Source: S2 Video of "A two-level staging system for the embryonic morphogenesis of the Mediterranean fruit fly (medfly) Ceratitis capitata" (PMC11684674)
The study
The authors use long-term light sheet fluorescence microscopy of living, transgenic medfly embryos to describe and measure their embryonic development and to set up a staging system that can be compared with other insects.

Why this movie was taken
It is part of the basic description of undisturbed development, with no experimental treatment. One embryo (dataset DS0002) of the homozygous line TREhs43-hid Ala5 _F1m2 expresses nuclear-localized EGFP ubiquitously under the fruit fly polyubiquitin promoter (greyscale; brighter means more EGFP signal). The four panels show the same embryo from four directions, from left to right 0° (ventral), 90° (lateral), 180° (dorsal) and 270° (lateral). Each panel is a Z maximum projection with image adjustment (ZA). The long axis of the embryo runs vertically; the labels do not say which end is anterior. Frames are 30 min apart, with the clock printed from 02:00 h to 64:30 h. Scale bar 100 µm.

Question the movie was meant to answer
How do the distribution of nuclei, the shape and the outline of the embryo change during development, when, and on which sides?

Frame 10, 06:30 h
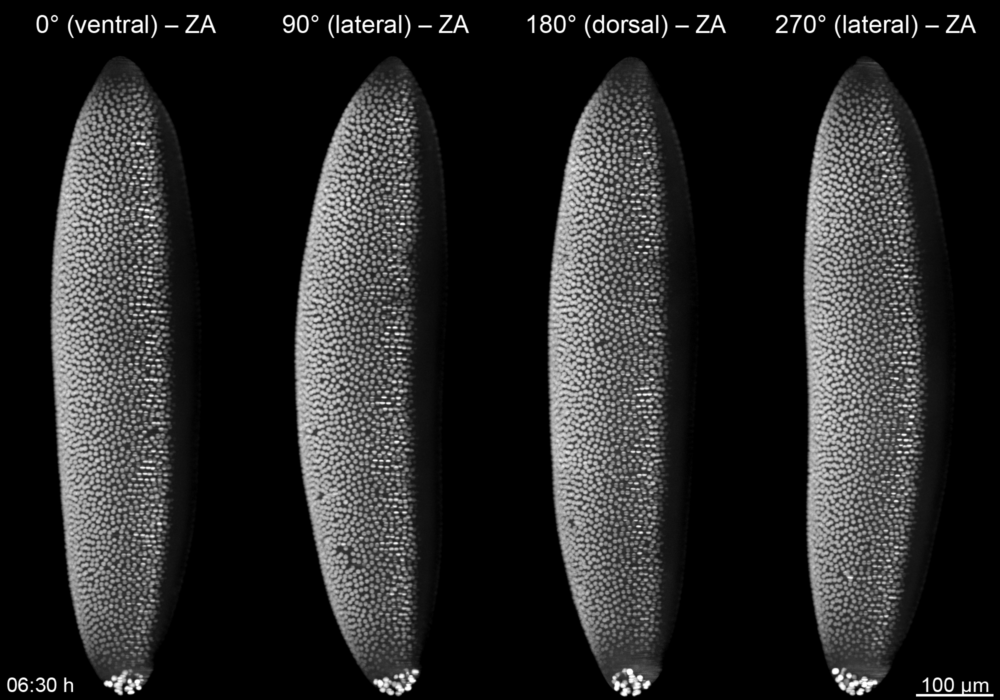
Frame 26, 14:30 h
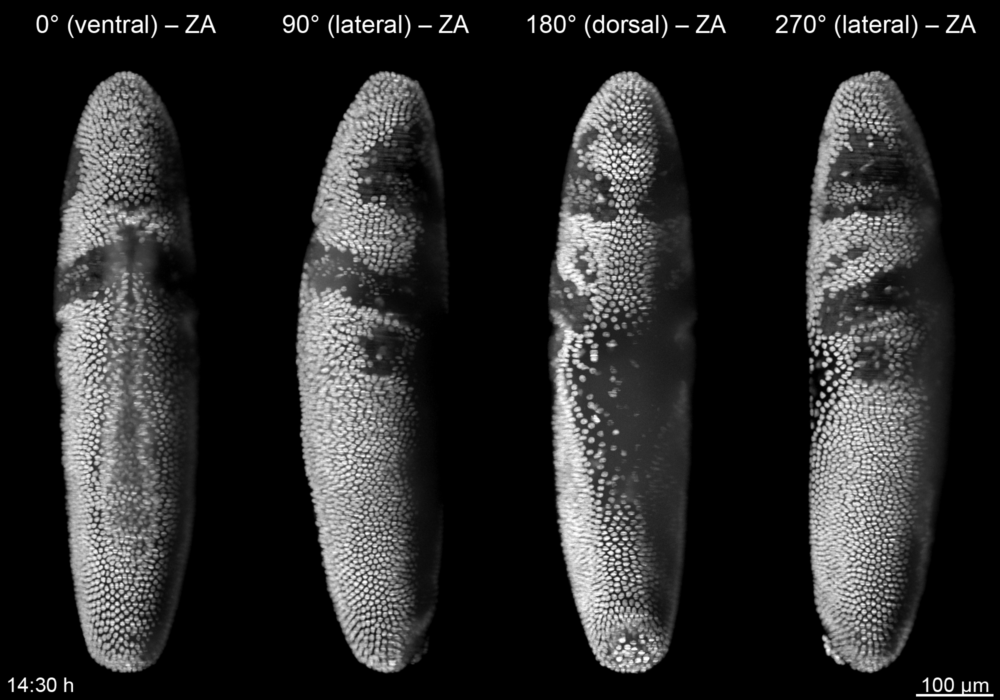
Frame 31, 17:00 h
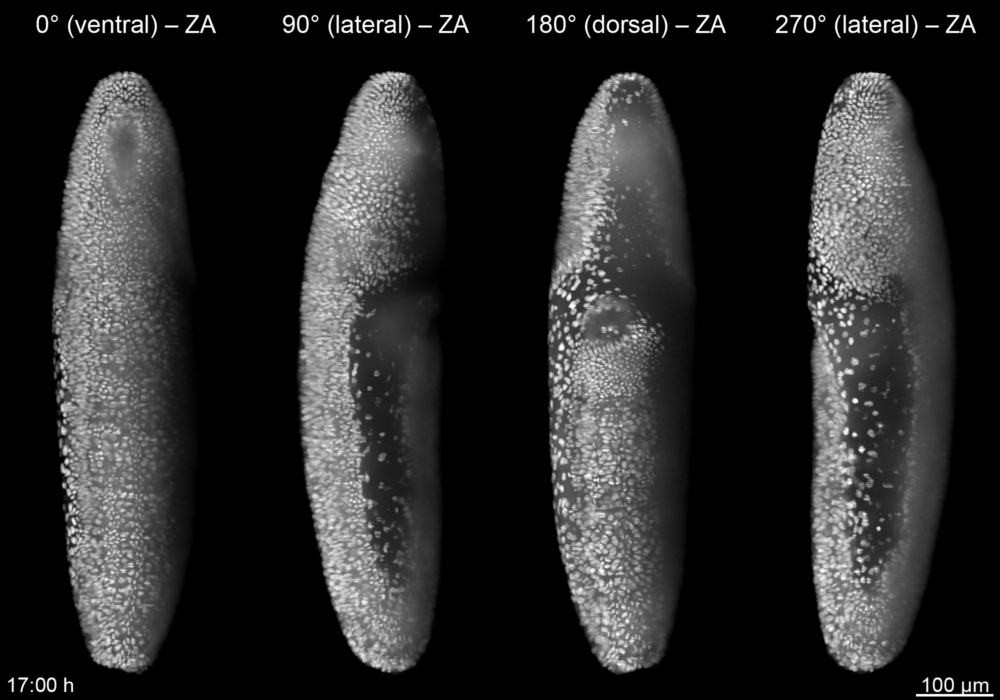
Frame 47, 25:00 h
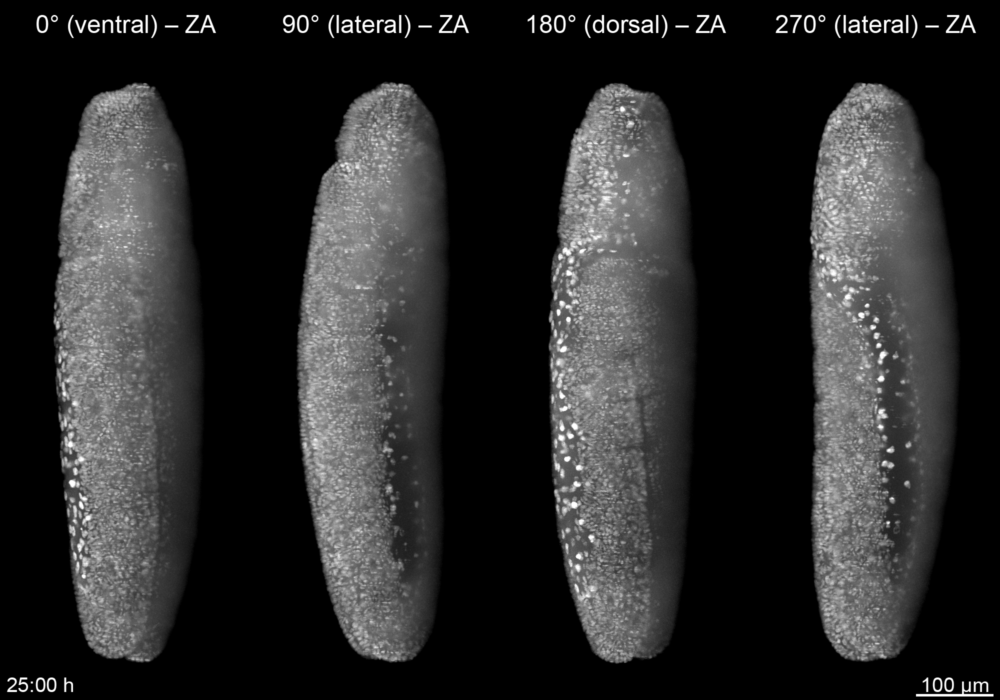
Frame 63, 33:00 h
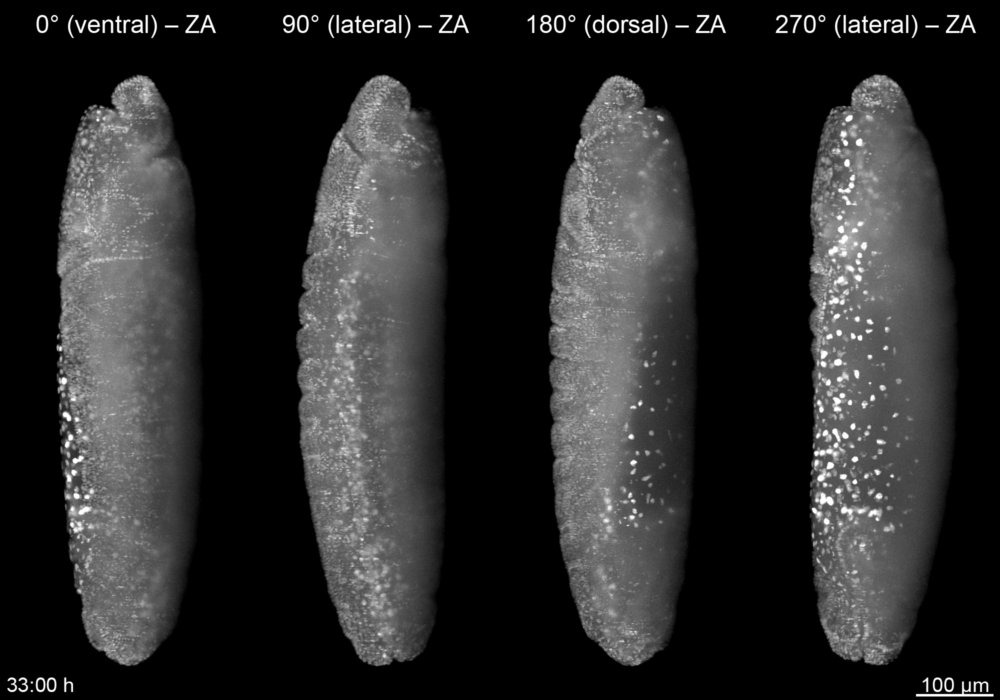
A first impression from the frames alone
A helical twist travels along the extended germband, posterior trunk first, and resolves into a roll of about a quarter turn. At 18:00 h both amnioserosa strips lie parallel to the long axis but displaced the same way, so the embryo has rolled as a body. From 19:30 to 23:00 h both strips slant the same way, anterior-left to posterior-right in both opposite lateral views, which is a helix and not a tilt. By 25:00 h they are nearly straight again, and by 27:00–28:30 h the dorsal side has rolled toward 270°. The roll thus reversed, with the posterior trunk leading and the anterior trunk following hours later, before any muscle could plausibly act. If the views are not mirrored the helix looks left-handed. In Drosophila, loss of integrin-mediated attachment of blastoderm to the vitelline envelope lets the extending germband twist, and Myosin 1D can twist tissue chirally. A regular twist in wild-type medfly could reflect naturally weak shell attachment or a chiral bias. My notes record similarly slanted strips in a second embryo, so it may not be an accident.

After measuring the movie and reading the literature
Medfly embryos twist inside the egg, then untwist
In two of two filmed medfly embryos the fully stretched-out body twists by about a quarter turn between neck and tail, in the same direction, and straightens again over five to six hours, although stills of a third embryo at about the same stage look untwisted.

What could not be tested comes first. No force, attachment or membrane data exist, no embryo was mounted tail up, and the movies of DS0003-DS0005 were not available. The cause of the twist is therefore open. One embryo seen only in stills speaks against it being universal.

By about 18 h the medfly germband has extended round the posterior pole and its tip lies behind the head. The amnioserosa is squeezed into a strip along each flank. In a straight body both strips run parallel to the egg axis; in a twisted one both lean the same way on an unrolled surface.

In two of two filmed embryos they lean the same way. A cylinder map and a joint fit of both strips give, for DS0002, no helix at 18 h, 255 degrees per egg length at 20.5 h, and none by 26 h. DS0001 peaks at 225 at 19.5 h with the same sense. About a quarter turn separates neck from posterior trunk. Scrambled maps score far lower, and mirrored maps flip the sign. The motion of all nuclei agrees in direction in several frame pairs, but recovers about half the fitted unwinding and fails at the fastest step.

The order of movement is not shared. In DS0002 the posterior turns first and later swings back, and the anterior closes the remainder during a whole-body roll. In DS0001 both ends wind in opposite directions and the anterior does most of the unwinding, with little roll. The first reader's travelling, posterior-first sequence fits one embryo in part, and not the other.

A still of DS0005, two hours into stage 10, shows head, germband tip and posterior notch in line. At that stage age the other two had 210 and 150 degrees per egg length, though at the same clock time DS0002 had only 60. A later twist in DS0005 is possible.

The explanation I prefer, at about even odds, is mechanical: a slender, loosely held embryo slides in its shell when fully extended and relaxes as retraction begins. Shared handedness in two embryos has a one-in-two chance of coincidence, and both were mounted and lit alike, so intrinsic chirality and setup bias both remain.

The paper does not mention the twist in the passages and supplements searched, though Fig 4B displays one slanted strip. The nearest opened result is midline rotation in Drosophila lacking a cephalic furrow (PMC12527943). New here is a reversible twist without perturbation, in two medfly embryos.

The deciding test is to score the deposited DS0003-DS0005 movies with this fit, and embryos mounted tail up.

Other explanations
1. Intrinsic chiral bias (Myo1D-like), about 22%. For: same sense and similar peak (255, 225 deg/EL) in 2 of 2 embryos mounted at different azimuths (methods corrections -7 and -40 deg). Against: n=2; DS0005 looks untwisted. Untested.
2. Bias from mounting, illumination or stage rotation, about 22%. For: both embryos appear anterior up, are partly embedded in an agarose film, lit from one side and rotated in the same steps; the sense cannot be separated from the setup. Against: DS0005 was handled alike. Untested.
3. Projection, registration or egg tilt, under 3%. Against: straight frames in the same eggs give b near 0; the mirrored control flips the sign; both strips on opposite flanks shift together on the cylinder map.
4. Asymmetric strip narrowing rather than axial torsion, under 5%. Against: shared b with k fitted separately, and head and trunk nuclei counter-move in several frame pairs. For: that nuclear check recovers only about half the fitted unwinding and fails at the fastest winding step.
5. Muscle, under 2%. The paper places regular muscular movement in event VI, much later.

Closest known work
- PMC12527943 (opened by word search), nearest: in Drosophila, loss of the cephalic furrow causes variable ventral midline distortion or rotation about 1.5 h after gastrulation onset. Same: midline rotation during germband extension. New here: in undisturbed medfly, which has a cephalic furrow, at the fully extended stage, about a quarter turn, and reversing; 2 of 2 filmed embryos.
- PMC12527948 (opened by word search): companion paper; Ceratitis belongs to a family with a cephalic furrow. No twist passage returned.
- PMC9200851 (opened): data descriptor of the same embryos; the passages read do not mention a twist; its supplementary panels could not be viewed.
- PMC5997448 and PMC7200016 (search results only, not opened): chiral twisting of the Drosophila hindgut, and Myo1D/DAAM laterality; organ level.
- The Drosophila/Tribolium vitelline attachment work cited by the first reader was not found and stays a recalled lead. Whole-embryo rotation in lower flies is general knowledge, not retrieved.

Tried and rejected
- Single-strip line fits: noisy on the 90 deg strip; replaced by the joint fit with scrambled and mirrored controls.
- First plot of end azimuths (lower panel): 180 deg ambiguity; corrected by continuity in a check.
- Texture correlation: decorrelates on fast steps and recovers about half the fitted unwinding; used for sign only, and its contrary steps are listed.
- 'Posterior leads, then springs back' as a general rule: withdrawn, 1 of 2 embryos.
- 'Anterior never follows': withdrawn; it closes the last ~37 deg in DS0002 and most of the twist in DS0001.
- Large late roll as a regular feature: 1 of 2. In DS0001 from 24 to 26 h the posterior stays at about 170 deg while the anterior comes from 147 to 168.
- Handedness in real space: not verified.

